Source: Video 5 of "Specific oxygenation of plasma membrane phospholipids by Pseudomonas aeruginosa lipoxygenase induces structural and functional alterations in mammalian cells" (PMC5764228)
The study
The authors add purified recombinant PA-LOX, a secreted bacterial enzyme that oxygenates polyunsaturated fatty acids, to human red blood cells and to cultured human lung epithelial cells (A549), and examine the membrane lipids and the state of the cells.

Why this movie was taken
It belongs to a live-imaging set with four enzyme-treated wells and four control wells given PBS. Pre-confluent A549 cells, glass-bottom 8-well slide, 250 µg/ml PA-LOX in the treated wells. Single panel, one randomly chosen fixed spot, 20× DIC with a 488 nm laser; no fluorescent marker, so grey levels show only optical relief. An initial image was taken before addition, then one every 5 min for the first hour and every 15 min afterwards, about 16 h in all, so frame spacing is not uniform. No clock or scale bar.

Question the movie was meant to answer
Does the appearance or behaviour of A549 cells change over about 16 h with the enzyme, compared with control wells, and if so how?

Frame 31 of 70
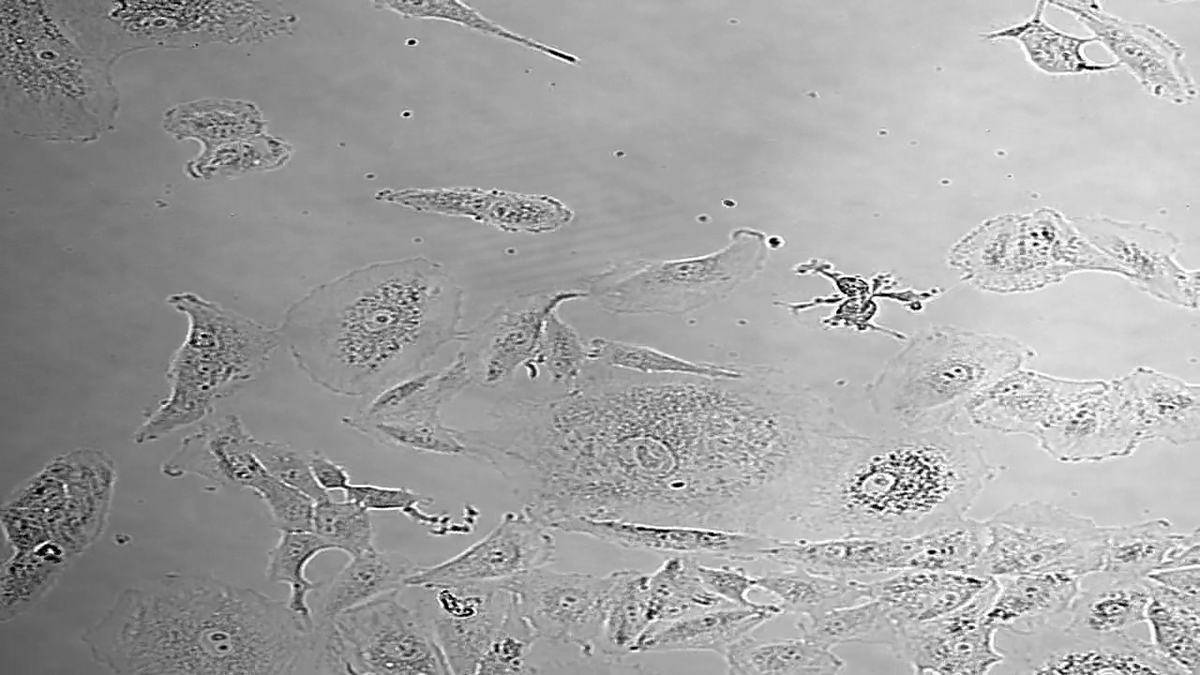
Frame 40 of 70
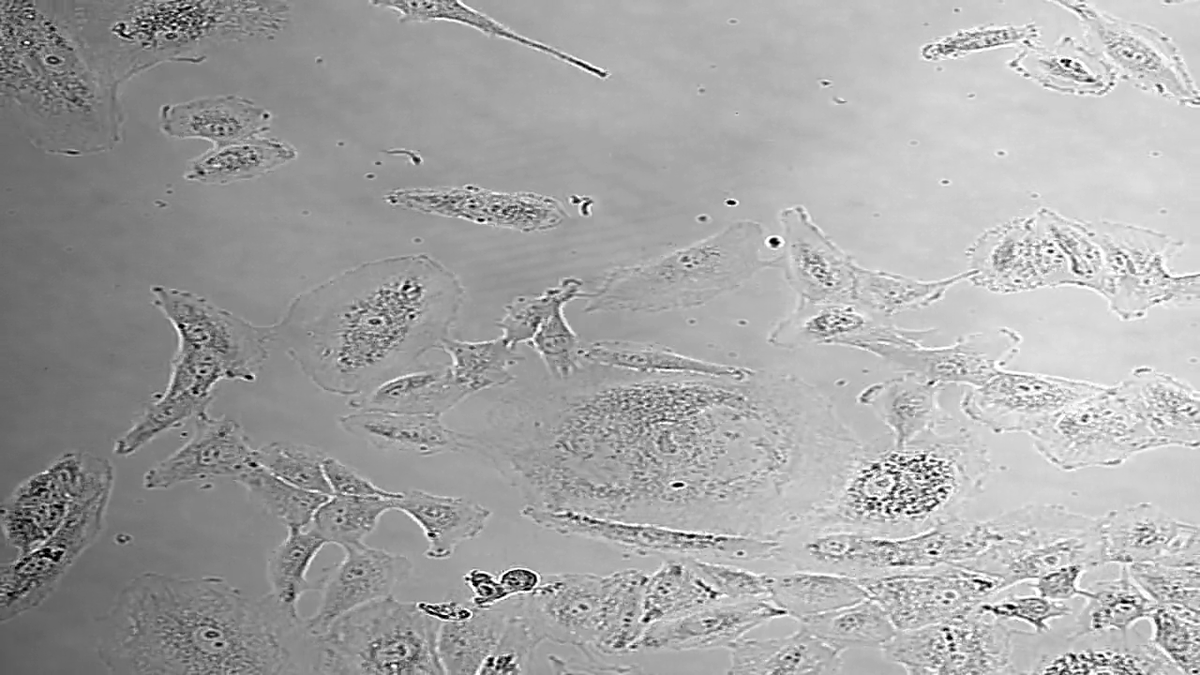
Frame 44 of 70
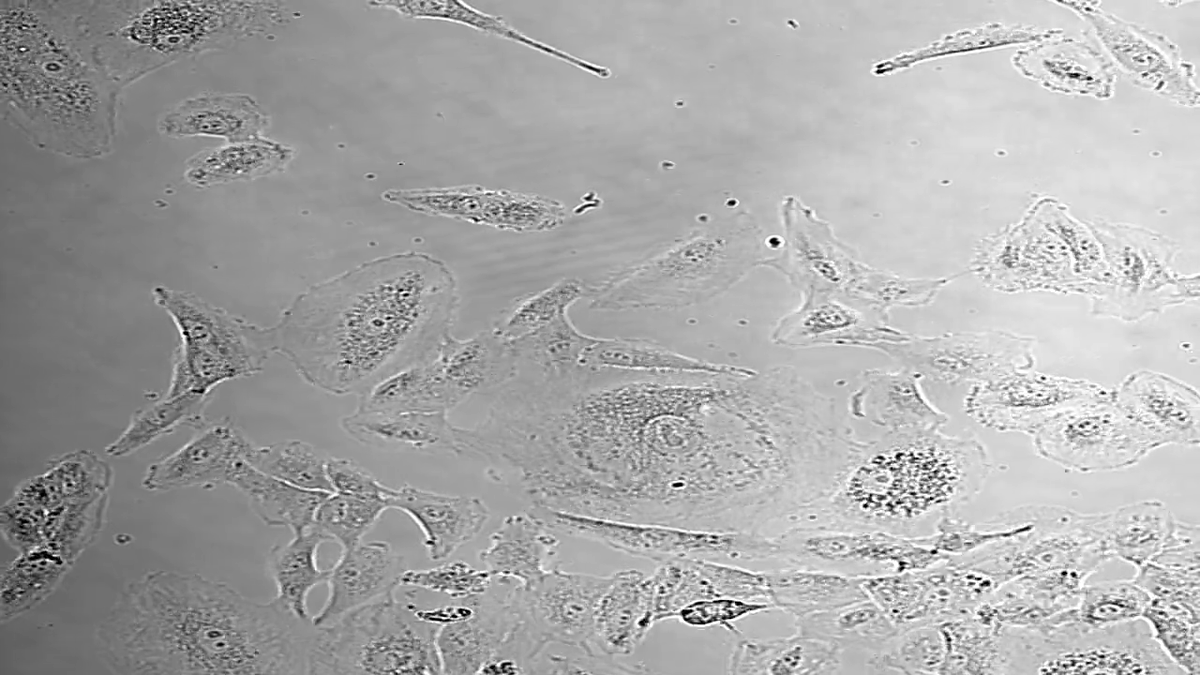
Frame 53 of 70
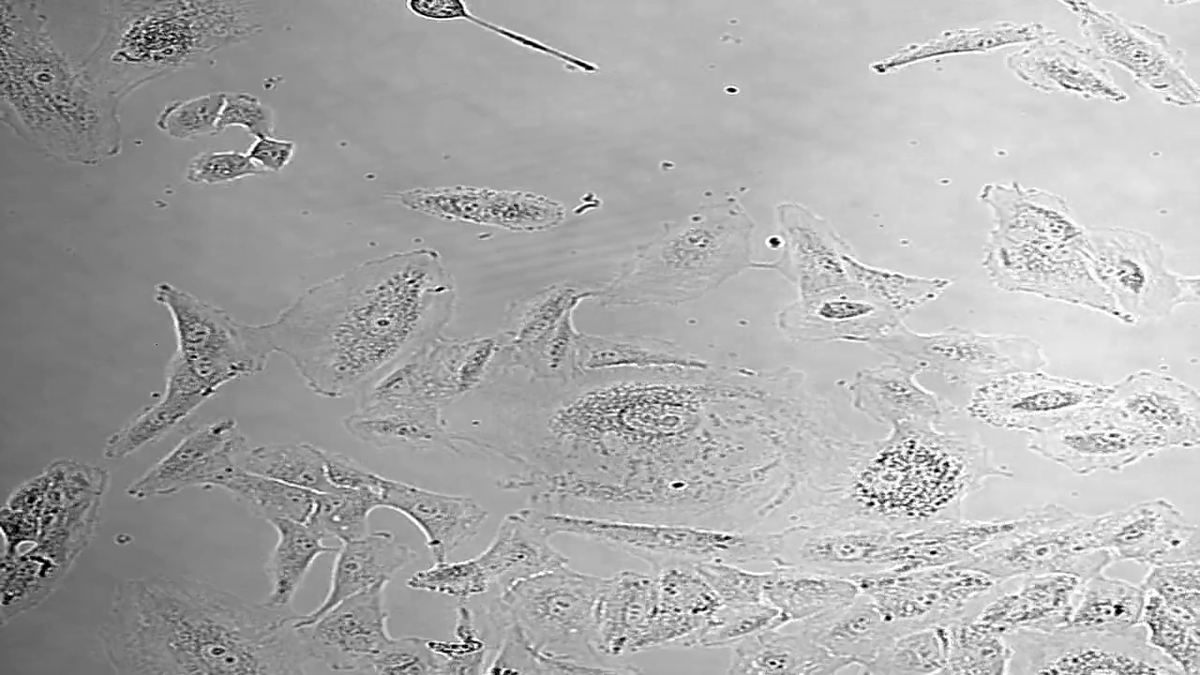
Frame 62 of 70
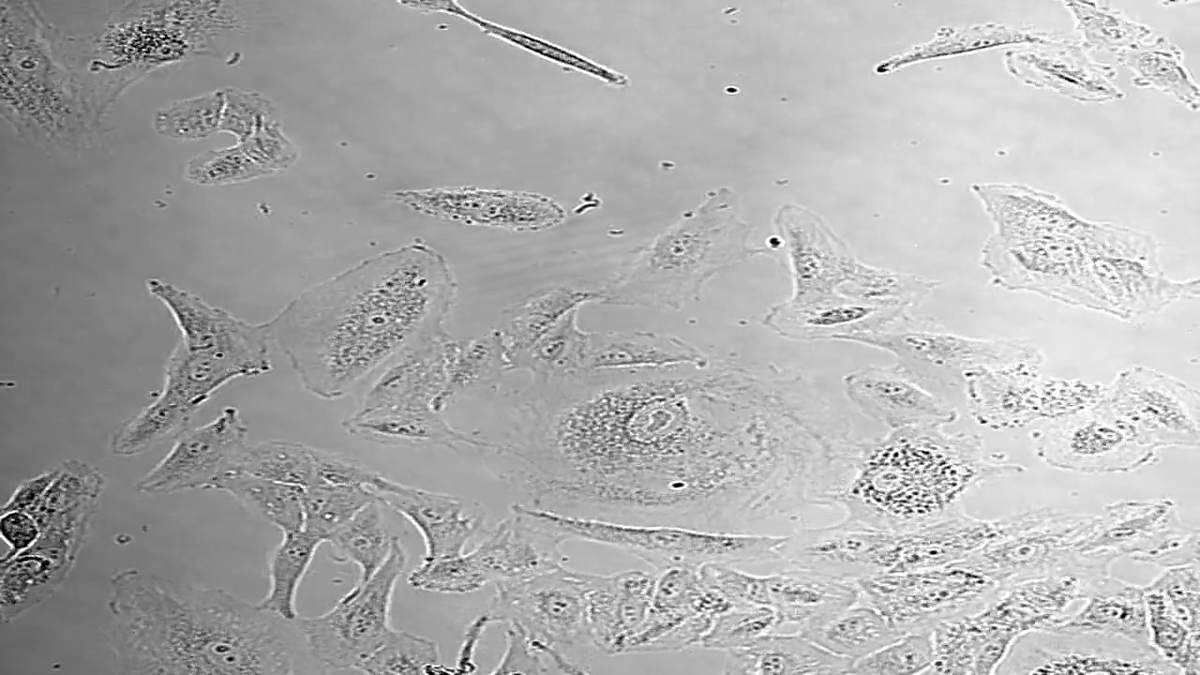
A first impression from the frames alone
Possible three-way (tripolar) division of the star-shaped cell. Frames show: a single flat cell (frame 28) contracts to a star and a cleft, many-armed body (30-31). It re-spreads as a group with two clear nucleus-like centres plus a third, fainter granular centre on the right side (34-48, still suggested at 58-70). The notes call this a daughter pair. Established: tripolar mitosis and later fusion occur in aneuploid tumour lines. Inference: the mother may have made three daughters, or two cells sharing three nuclei. The lower daughter is also the one with the persistently dark nucleus, so missegregation could link the two. The third centre may be only beaded lamella or cytoplasm from the collapsed arms, which lay on that side at frame 32.

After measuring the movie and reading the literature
Apparent three-way division is probably an ordinary two-way one
One lung cancer cell that seemed to split into three most likely split into two, and the apparent third centre lies where one of the parent cell's leftover arms flattened out, without showing a clear nucleus.

This rests on one division in one unlabelled movie. The test that would settle it, a DNA or spindle label, cannot be run.

The first reader proposed that a star-shaped A549 cell divided three ways, or left two cells sharing three nuclei. The sequence is real. A flat cell with one nuclear region loses its nuclear outline at frame 29, contracts to a star at frame 30 and is many-armed and cleft at frame 31. At full resolution frame 30 has a single horizontal bar near the cell centre, and frame 31 has two rounded bodies with one horizontal cleft, the geometry expected if the bar is a metaphase plate. That identity is inferred. Automatic lobe counting failed on frame 31, so the two-body count is visual. At frame 32 two compact granular bodies are seen, with a beaded sheet where the thick right arm had been.

A third granular patch does appear there in frames 36-48. It has several dark dots and, in some frames, a line separating it from the upper daughter. Averages show no convincing nuclear outline. The persistence test is mixed. At a lag of five frames the patch scores 0.28-0.36, against 0.44-0.62 for three nuclear references but 0.29-0.34 for a fourth. At short lags before frame 49 it scores within the nuclear range, and lamella does too. After frame 49 its pattern is lost faster than in all four. The patch lies 6-10 px from the frame-31 arm centre in frames 36-44, but 15-19 px in frames 33-34.

The best comparison is in another well. In mmc3, a PBS control by file order, a star-shaped cell divides in two at frame 64 while a lower-right arm flattens into a separate granular patch that persists to the last frame. Thus such a patch can follow a two-way division without enzyme. Of four other divisions viewed closely, all four gave two daughters and one left such a patch. No convincing three-way division was found among the strongest events in four other movies, one of which showed no clear division.

The likeliest account, about 80%, is a two-way division whose residual arm re-spread. Tripolar division stays at about 10%, because 15-min sampling and unlabelled optics cannot exclude a small third chromatin mass. A separate fragment is possible. The link to missegregation is untested.

The paper counts mitoses and mentions no multipolar division in the passages found; Fig. 8 shows two-body divisions with arms. Respreading onto the mother's footprint is established (PMC7614879). The finding is ordinary, useful mainly as a caution when counting daughters in unlabelled movies.

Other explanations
1. True tripolar division with three nucleated daughters, about 10%. For: partly bounded patch, nucleolus-like dots, short-lag persistence within nuclear range, and a dark ridge in the lower body at frame 31 near (865,306). Against: one bar, one cleft, two bodies, no convincing outline, late loss of pattern. 
2. Two daughters plus a truly separate anucleate or micronucleated fragment, about 8%. For: border lines at frames 41-44, 53-59, 66. Against: no clear border to the upper daughter by frames 67-70; overlapping lamella edges give similar lines. 
3. Neighbour's cytoplasm entering along the bridge at upper right, about 2%. For: bridge present in frames 32-44. Against: the patch arises on the mother's own footprint and arm at frames 29-32. 
4. Missegregation explaining the dark lower daughter: untested, needs a chromatin label. The dark object is a compact granular body containing a nucleus, later a thin strip.

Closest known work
Nearest: PMC7614879 (opened by passages). Daughters respread along retraction fibres and reoccupy the mother's footprint. Same: patch on the mother's arm and footprint. Differs: MCF10A cells, thin fibres, no separate island in the passages read. What is left as new is at most the partly bounded granular patch, seen here once and in mmc3 once; not established as a separate body. 
PMC2289843 (opened by passages): multipolar mitoses in tumour and transformed lines, mostly tripolar or tetrapolar, shown with DNA and pole labels, which this movie lacks. 
PMC4891019 (opened by passages): multipolar mitosis after chrysotile in LC-HK2 and RPE-1; different agent and cells. 
PMC6721694 (abstract opening only): heat-induced multipolar divisions in live imaging.

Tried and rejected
Automatic lobe counting failed at frame 31: the two bodies merged into one peak at (856,302), with further peaks on the arms at (881,287) and (913,300); it separated two main bodies in several ordinary divisions but gave three in mmc3 frame 64 and mmc7 frame 13. So two lobes at frame 31 rests on visual reading. The persistence test on the mmc3 island failed: island 0.21-0.31, its daughter 0.19-0.28, so absence of a nucleus in that island is also by eye. mmc7 frames 13-14 show a chain of rounded pieces that resolves into two spread cells. Energy-threshold tracking was too noisy to count mitoses. A larger nucleus reference set was not run.

